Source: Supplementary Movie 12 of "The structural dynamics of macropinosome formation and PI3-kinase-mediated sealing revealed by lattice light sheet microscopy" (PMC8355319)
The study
The authors film living mouse macrophages, mainly by lattice light sheet microscopy, to follow the plasma membrane and PI3-kinase activity during macropinocytosis, the uptake of extracellular fluid into large vesicles formed from membrane ruffles. They also test stimulation and drug inhibition.

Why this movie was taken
It accompanies the single-cell fluorescence imaging of the CSF-1 experiment with a field of many cells. Macrophages (most likely fetal liver macrophages; the cell type is not stated for this movie) were starved of the growth factor CSF-1 for about 24 h, then given CSF-1 (50 ng/ml in the light sheet protocol). The available description is cut off, but says the view starts promptly after an event, most likely CSF-1 addition. Single brightfield panel, grey levels only, no fluorescent marker shown. 100 frames; no clock or scale bar is visible in the first and last frames, and the frame interval is not known.

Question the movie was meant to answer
How do the shape and surface of starved macrophages across a field change, if at all, after CSF-1 is added, and how similar are the cells to one another?

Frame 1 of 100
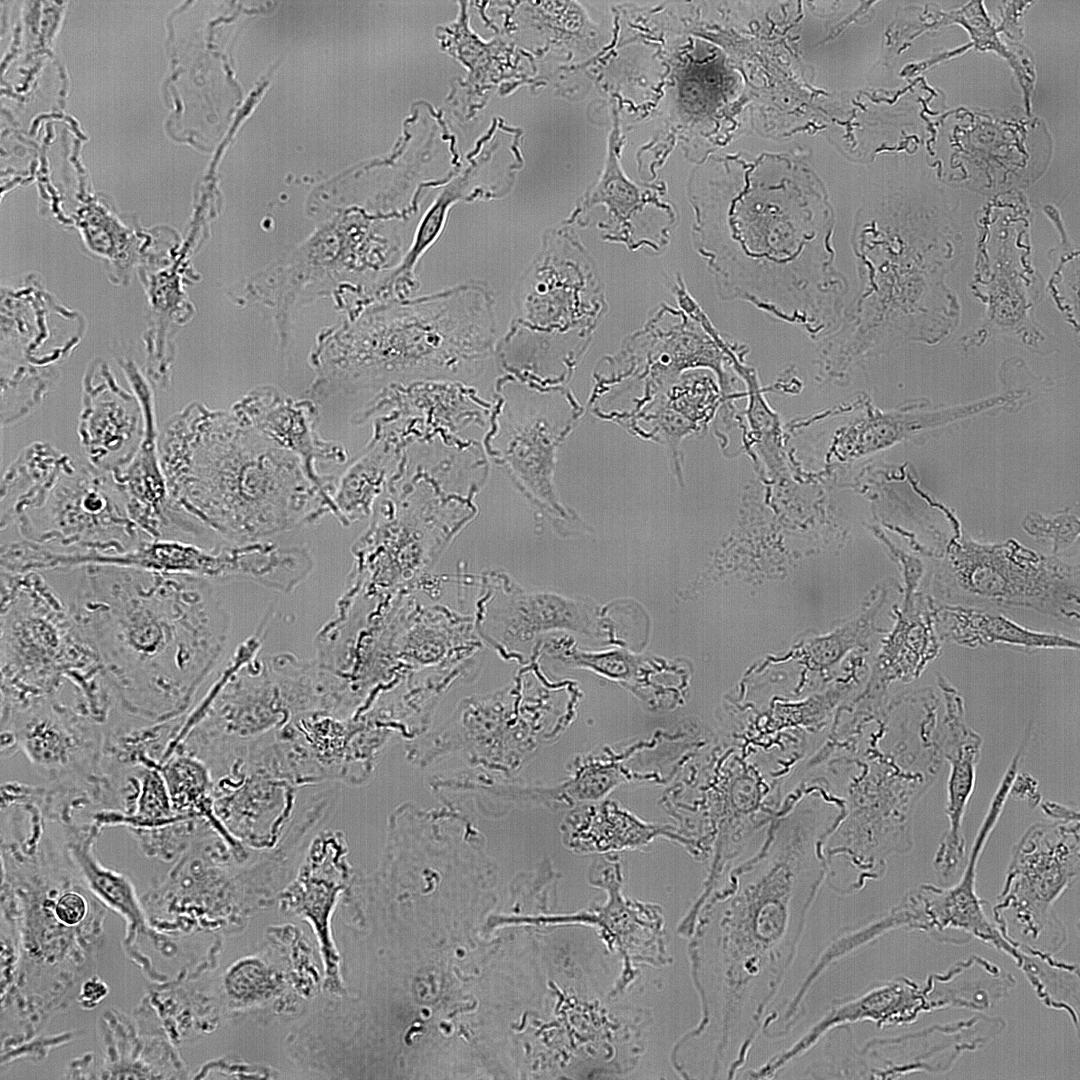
These macrophages sample their surroundings by pushing out actin-driven membrane ruffles, some of which fold over and seal, trapping fluid in macropinosomes that shrink and mature inside the cell. CSF-1 strongly boosts this process. From other work, its receptor tyrosine kinase (CSF-1R) activates PI3-kinase and Rac, which promote actin assembly at the membrane, and starvation probably lets unoccupied receptor accumulate at the surface. CSF-1 is not strictly required: in the companion light-sheet movie a starved cell already raises small local ruffles and holds vacuoles before CSF-1, then builds one ruffle wall around almost its whole upper surface soon after it.

The population here resembles that stimulated state: many cells carry sinuous, high-contrast folds along broad, thin lamellae, several bending into near-complete rings, and one flat cell at upper right has a second ring around its nucleus. Brightfield contrast reports thickness and refractive index, so these lines are most likely upright, partly circular dorsal ruffles. The response has probably begun, but this field has no pre-stimulus frame.

The cells differ widely. Some are spread flat around a central nucleus, others are spindle-shaped with long processes, and a few lamellae are nearly smooth. Large clear vacuoles are scarce; the few round, refractile bodies could be vesicles, engulfed material or debris. A single frame cannot show whether any ruffle is closing.

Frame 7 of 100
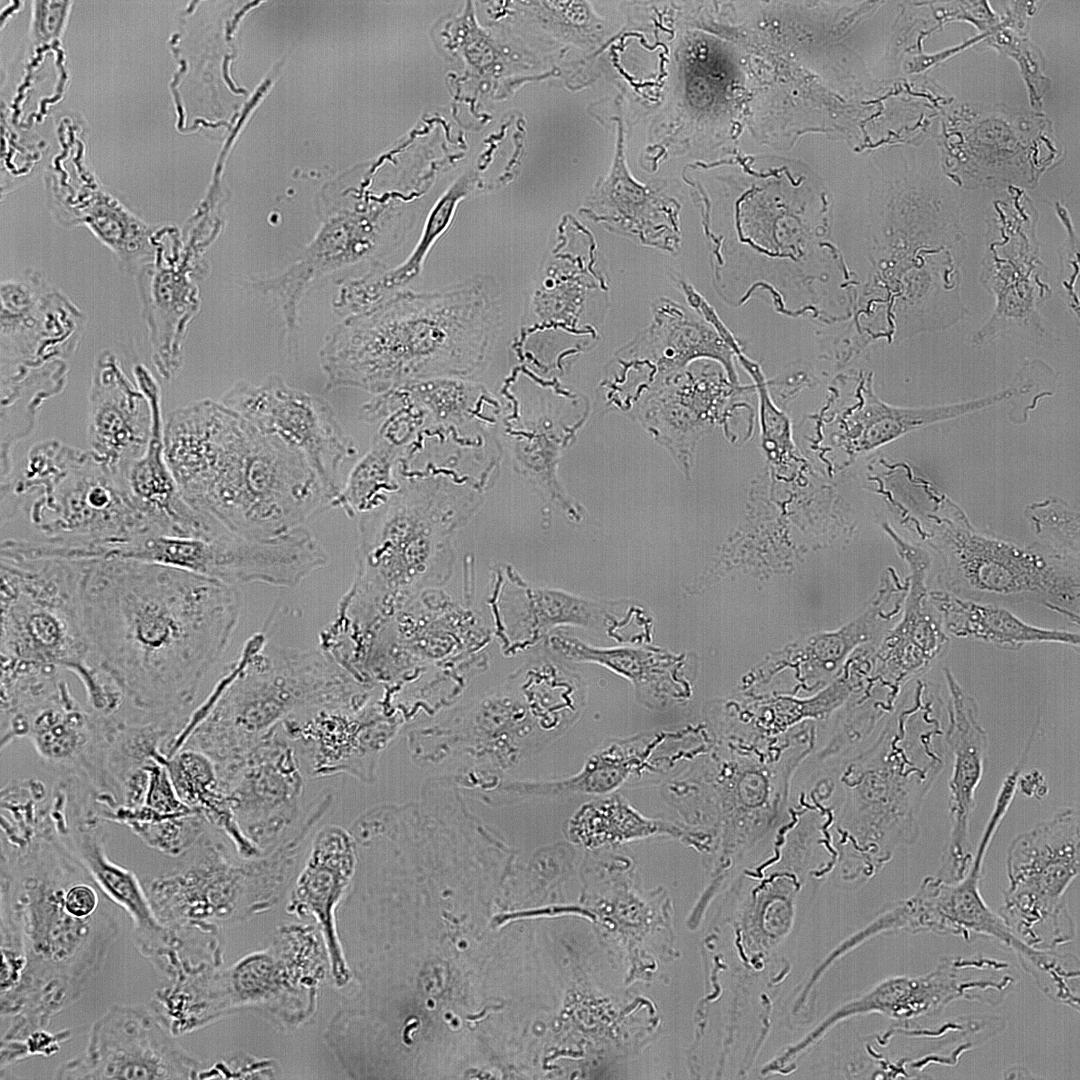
The macrophages draw their ruffles inward as closing rings while nuclei, cell bodies and long tails hardly move, so the membrane reorganises much faster than the cells migrate. In the elongated cell at upper centre, folds lining both sides of a broad lamella join into one loop that narrows from frame to frame and leaves a smooth margin outside it; the slender cell beside it does the same. A small ring at one end of the bipolar cell near the centre loses about two thirds of its enclosed area between frames 3 and 7. This directed contraction marks circular dorsal ruffles, which in other cells travel as fronts of actin polymerisation and can close into macropinosomes (PMC5481797); here no closure is resolved yet.

Timing is not uniform: the large flat cells on the left have smooth margins and one nearby club-shaped cell has already lost its frontal folds, whereas cells toward the lower right still carry long, open ones. The cells probably share one response but differ in its start, size or strength.

Small clear vesicles stand out more around some nuclei. A focus change is unlikely, because a dark speck on the substrate keeps the same contrast, so they may be new macropinosomes.

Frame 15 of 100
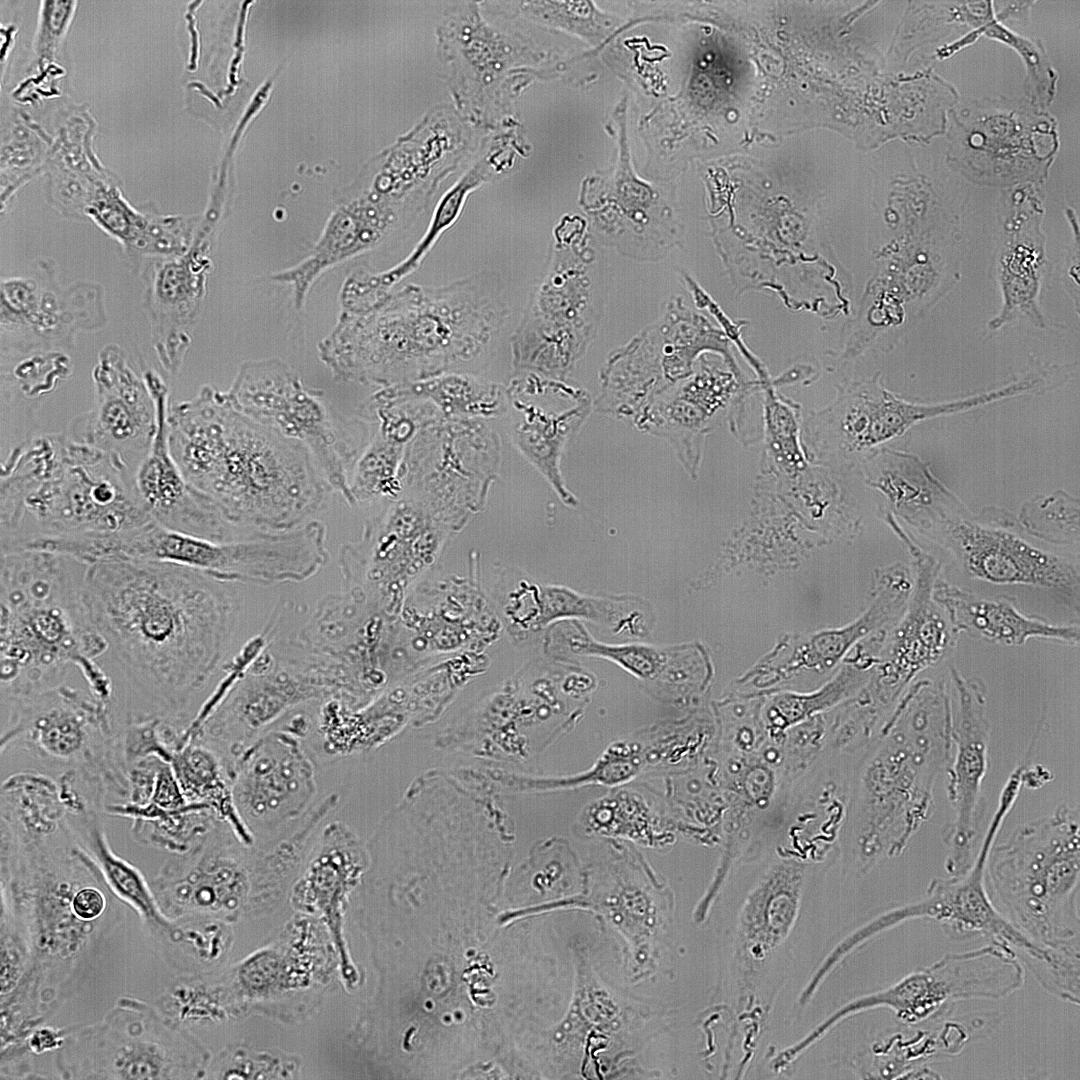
The population is moving from contracting rings to processing what they enclosed. Long folds shorten, draw inward and collapse into tight tangles across many cells, while rounded vesicles accumulate around nuclei and where folds had been. In the elongated cell at upper centre, the large loop breaks into a chain of small loops and clear vesicles. In the bipolar cell near the centre, one end still holds a compact ring while the ring at the other has tightened to a dark knot. The vesicles are most likely macropinosomes, though the moment of sealing is unresolved and some folds may simply have collapsed. A focus shift alone would not explain both the loss of folds and vesicles gathering at former ruffle sites.

The same order in separated cells suggests a common wave, most likely set off by CSF-1, with timing that differs from cell to cell: a flat cell at upper right and the tapering-tailed central cell still carry open folds while neighbours are smooth. In other work, CSF-1 makes macrophages rapidly internalise and degrade its receptor (PMC8919328), and PIP3 at each cup is brief; here both are only probable reasons for the burst ending.

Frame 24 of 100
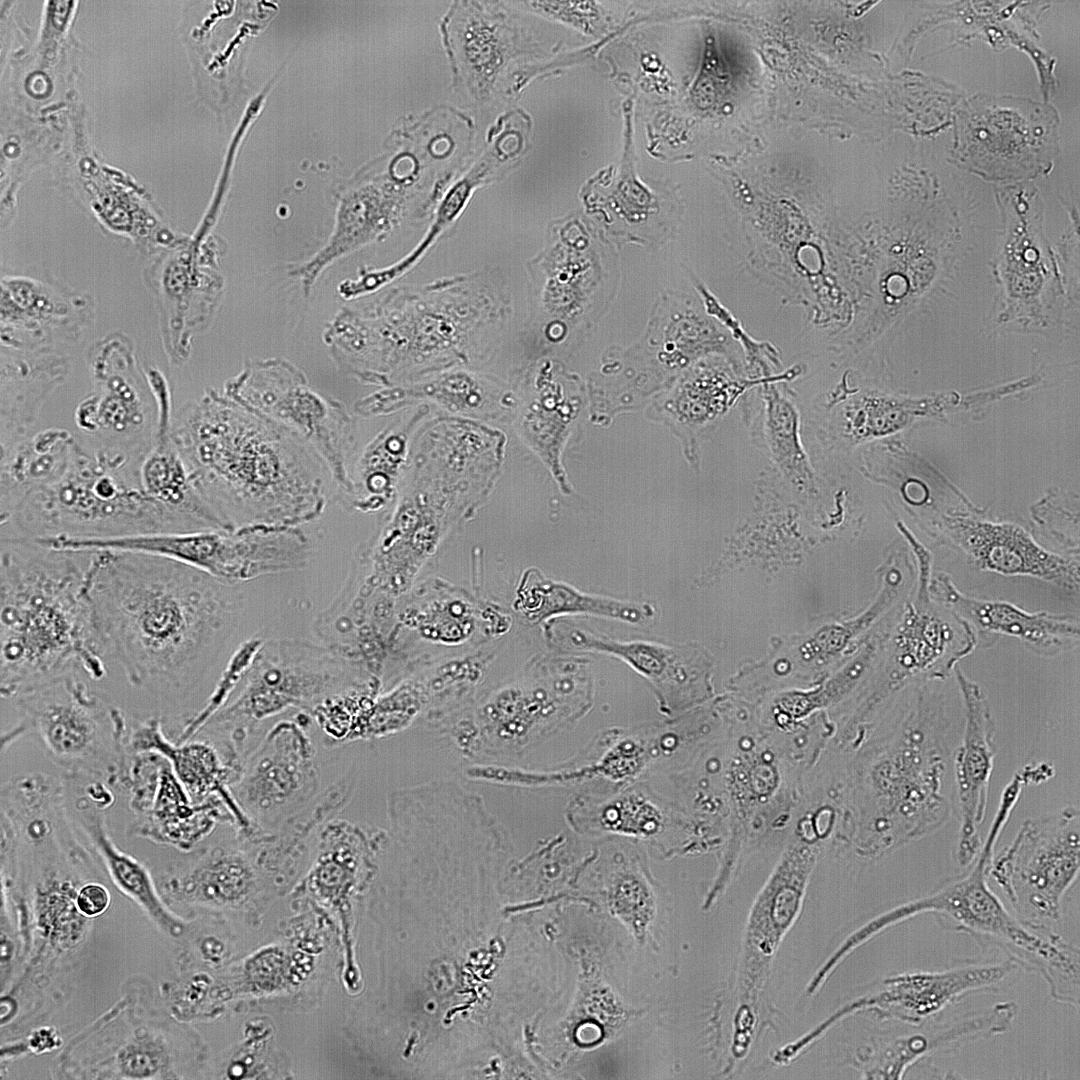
The macrophages are turning closed ruffles into macropinosomes: irregular loops and vesicle clusters resolve into large, smooth, round vacuoles. In the flat cell at upper right, a winding ring contracts to one loop by frame 17 and is a single smooth vacuole beside the nucleus by about frame 21, the most direct ruffle-to-vacuole sequence so far. In the elongated cell at upper centre, an oval vacuole enlarges while vesicles beside it disappear, leaving two big vacuoles. In a long cell at lower right, the ruffles have drawn to its two tips, the body has become a spindle, and the tangle at each tip rounds up into touching vacuoles.

The rounding probably marks sealing and loss of the actin coat, letting membrane tension and trapped fluid set the shape. In other macrophages, irregular new macropinosomes round up and often fuse (PMC6304739), which fits an enlarging vacuole next to vanishing vesicles; persistence over successive frames strengthens the case for real fluid uptake.

Ruffling has not stopped. The long cell at left loses its curved frontal fold, then raises new folds along its side. The response is therefore shared but staggered, with local reactivation still possible.

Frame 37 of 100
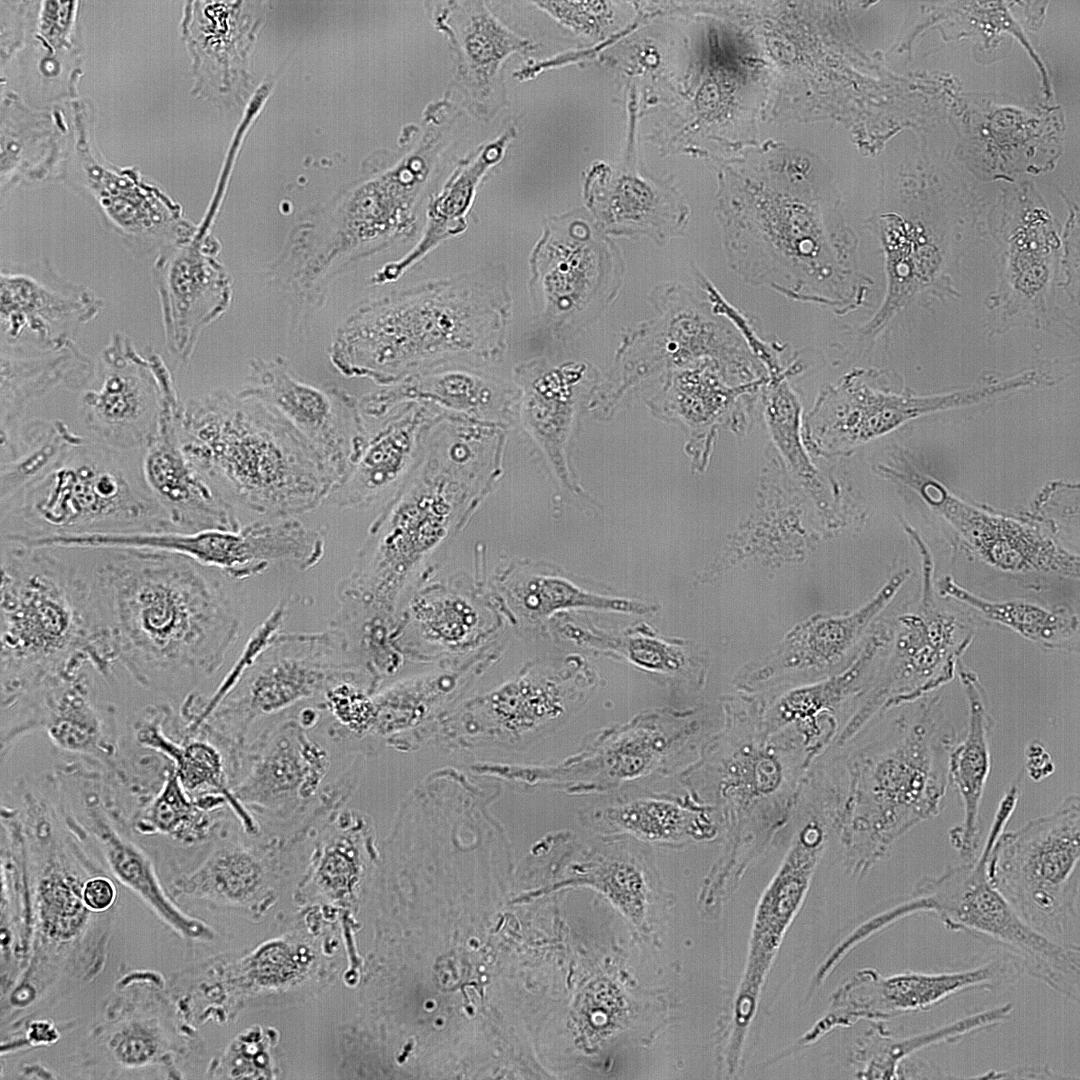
The macrophages are now fusing and shrinking their macropinosomes. In the long lower-right cell, the touching vacuoles at each tip merge into one within a frame or two (frames 25 to 27), direct support for fusion. The large round vacuoles then narrow step by step at a similar pace in separated cells: the elongated upper-central cell's pair, the flat upper-right cell's single vacuole and the lower-right tip vacuole are all still clear at frame 37 but about a quarter to a third narrower, so most of their volume has gone. Gradual shrinkage argues against bursting or emptying to the outside. In other macrophages, sodium and chloride efflux draws water out and the slackened membrane buds into recycling vesicles (PMC9203271); both are probable here.

Ruffling resumes, but as small local folds, not a second field-wide wave. The long left cell pushes out a broad lamella that develops folded edges and then partly draws back, and the upper-right flat cell and a tailed cell at right rebuild folded margins. The flat cell's neighbour raises a spiky tangle beside its nucleus that becomes a cluster of clear vesicles, so new uptake overlaps with clearing. Renewed local PI3-kinase and Rac activity is probable.

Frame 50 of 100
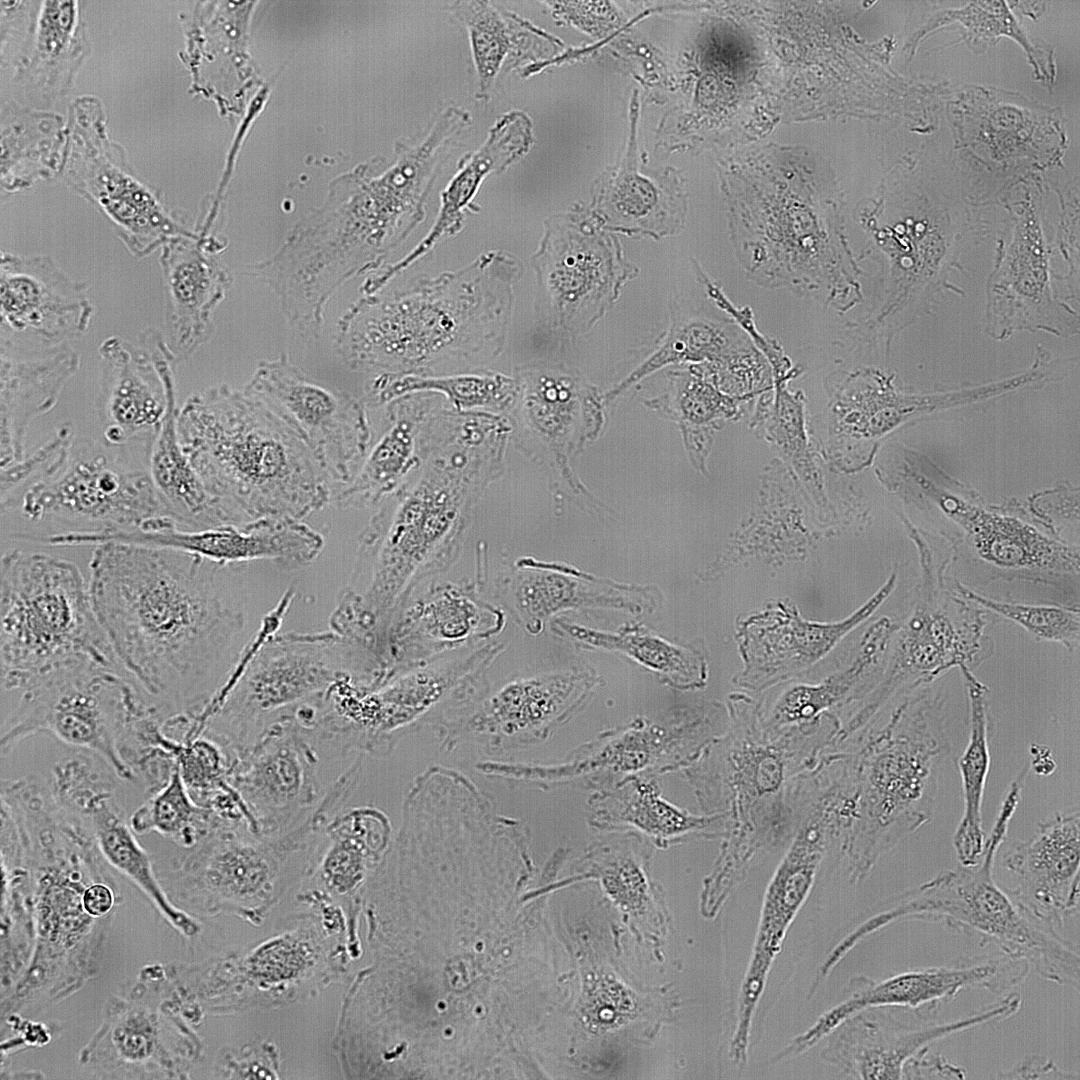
The macrophages now run macropinocytosis as an asynchronous cycle, with building and clearing going on side by side in different cells. In the slender cell at upper centre, the narrow tip opens into a broad lamella with a looped ruffle, and the large flat cell below raises one at a corner. Lower-left neighbours peak at different moments: one carries a large looped fold that shrinks within a few frames, another raises a frontal arc soon after, and a third is only now curling one up. In other work, CSF-1 first raises Rac and PIP3 activity along cell margins, which then settles into transient spikes at individual cups, at different times (PMC6304739); such local bursts fit that later phase, and also the basal ruffling of starved cells.

Meanwhile the first large vacuoles keep shrinking: those in the upper-central cell, the oval central cell and the tip of the long lower-right cell are down to about half or less of their frame-24 width. The central cell with a tapering tail replaces dark folds with clear vesicles, probably new macropinosomes. At upper right, the cell next to the large flat one holds a crowded vacuole cluster that gathered where it had raised folds beside its nucleus, so new uptake there outpaces loss.

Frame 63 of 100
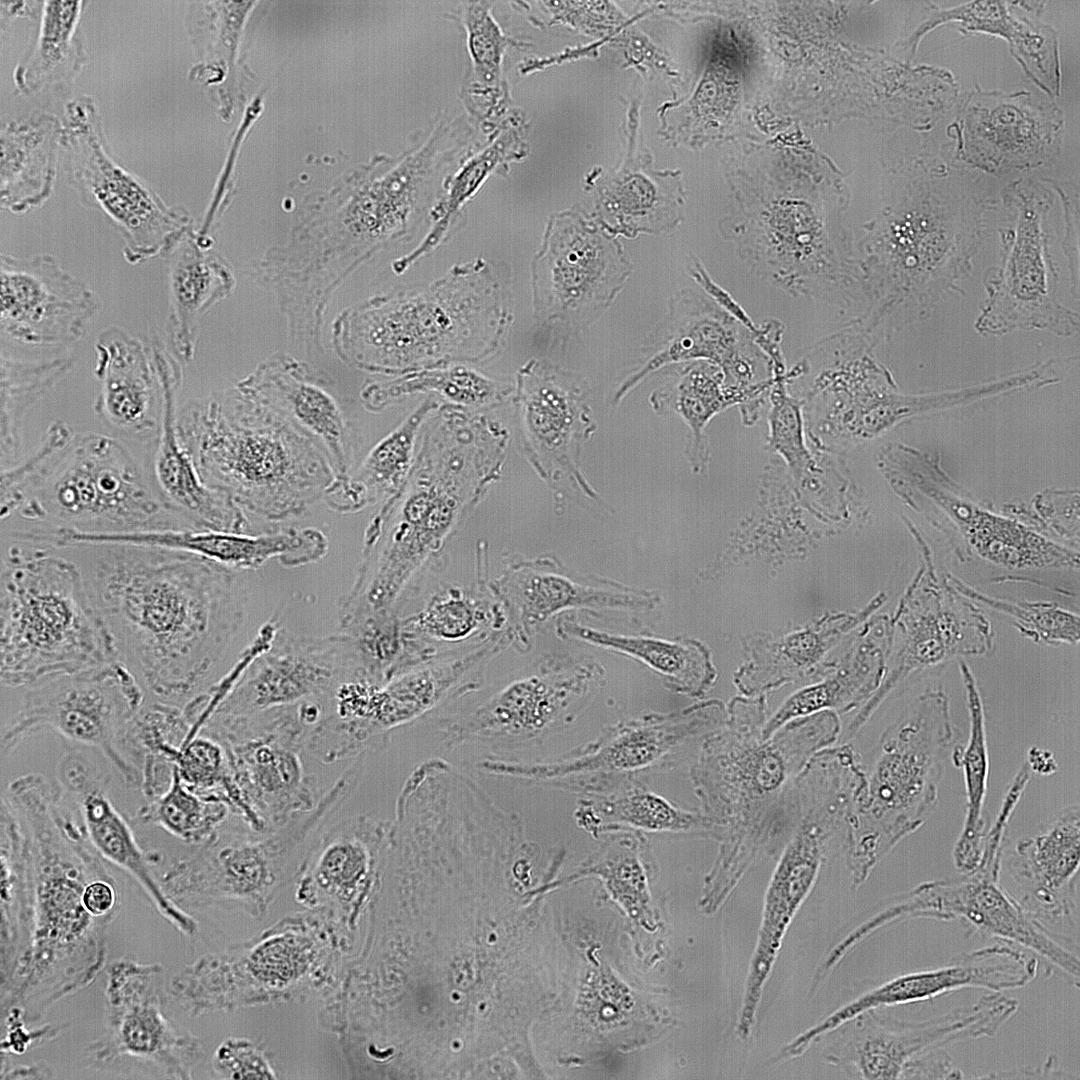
The macrophages keep cycling without a shared wave, and two cells now show most of a cycle in order. In the lower-left spindle cell, folds at the front end curl into a tight double-walled loop by frame 59, which closes down to a large, clear vacuole in exactly that place by frame 62 to 63. In the vesicle-filled cell at left, just above the long bipolar cell, folds rise at one end, curl inward and subside, and a large, clear vacuole appears on that side within a few frames. Both sequences fit a ruffle closing into a macropinosome, although sealing itself is not resolved and, in the second cell, fusion of smaller vesicles could contribute.

Elsewhere clearing dominates. The crowded vacuole cluster at upper right, which arose from new folds, gives way to smaller vesicles around the nucleus. The tapering-tailed central cell also loses its large vesicles, probably through water loss and membrane recycling.

Ruffling also accompanies shape change: the slender upper-central cell crumples its broad lamella while its opposite tip draws in. Rac-driven protrusion at one end and myosin contraction at the other could explain this, but neither is measured here.

